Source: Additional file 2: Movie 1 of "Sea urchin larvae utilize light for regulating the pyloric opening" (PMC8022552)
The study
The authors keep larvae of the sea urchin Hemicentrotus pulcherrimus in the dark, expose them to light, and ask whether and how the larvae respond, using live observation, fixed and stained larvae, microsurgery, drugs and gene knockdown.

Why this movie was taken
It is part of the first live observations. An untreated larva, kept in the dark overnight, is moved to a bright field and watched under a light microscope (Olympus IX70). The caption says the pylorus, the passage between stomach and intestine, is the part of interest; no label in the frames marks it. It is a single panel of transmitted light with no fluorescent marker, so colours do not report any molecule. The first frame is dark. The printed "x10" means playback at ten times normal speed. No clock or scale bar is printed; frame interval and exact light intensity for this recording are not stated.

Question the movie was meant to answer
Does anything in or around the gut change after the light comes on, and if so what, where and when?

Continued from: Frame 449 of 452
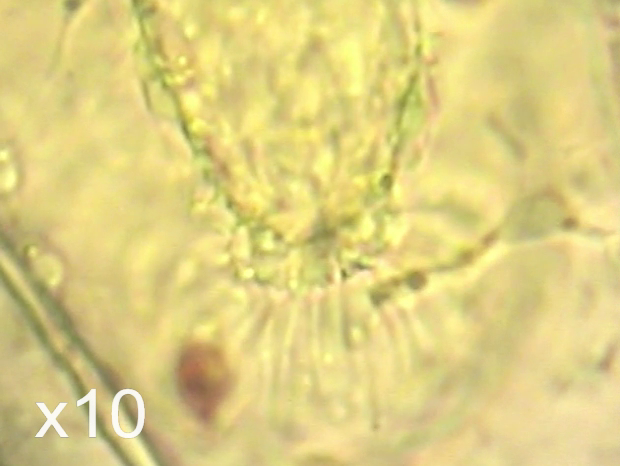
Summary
The pylorus is a contractile ring between stomach and intestine. Its tone probably keeps the gate shut, so food stays with the digestive enzymes, and loss of tone opens it. No clock is shown, so times are frame numbers. The larva was invisible in the dark until light came on at frame 4. The pylorus then looked closed, with cells crowded around a puckered spot. Slight loosening began at about frames 50–64, a pale oval appeared by frame 88, and by frame 128 the ring had opened into a broad arch, probably by relaxing. It widened by about another fifth by frame 150 and stayed open through about frame 266, with no contents visibly crossing. By frame 319 it was narrowing, apparently still in light. After a tug at about frame 340 and a partial recovery, it collapsed from about frame 389 and was puckered shut by about frame 412. Throughout, brief tugs shoved the whole gut toward the intestinal end and let it spring back. The delay leaves room for photoreceptor signalling through nerves, diffusible signals or the ring cells themselves, but the movie does not show which acted.

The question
Yes, something changes: the pylorus opens after the light comes on, then closes again. Frames 12, 128, 265 and 449 show closed, open, still open and closed. The junction's sides separate and converge far more than the skeletal rod or intestinal granules move, so drift, refocusing or the gut's tugs alone cannot explain it. The movie clearly answers what, where and when, in frame order. It only partly answers whether light is responsible: the order and delay fit a light response, but one larva without a dark control, and unseen before illumination, cannot exclude spontaneous cycling, handling or heat. Later work on many fixed larvae of this species supports light: about 2% had an open pylorus at light onset, 19% after two minutes and under 1% by eight minutes. That work proposes serotonin from brain neurons, then nitric oxide at the sphincter (PMC11489725). The movie itself does not address mechanism.

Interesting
1. The pylorus recloses, apparently under continuing light, and its final collapse is more than twice as fast as its opening. The signal may adapt, or the ring may run a fixed cycle of slow relaxation and active contraction. Reclosure is clear; the cause is a guess. Compare brief, prolonged and repeated light with dark controls watched in infrared, and block muscle contraction.

2. The gate stays wide open without visible emptying, although the gut is tugged repeatedly. Tugs come about every ten frames until the gate is open, then become sparse; later ones accompany the step at frame 340 and the start of the collapse. They may be swallowing contractions, and opening and propulsion may be controlled separately. The tugs are clear, their source is a guess, and transparent fluid would be missed. Film the esophagus and pylorus together in larvae fed fluorescent beads.

3. Probable mesenchymal cells remodel beside the gut: a pigmented cell rounds up and later extends a point, while a beaded process reaches beneath the junction. They may respond to light, sense wall strain or simply patrol. The movement is clear; cell identity and any link to the pylorus are uncertain. Label them, compare light with dark, and ablate them before illumination.

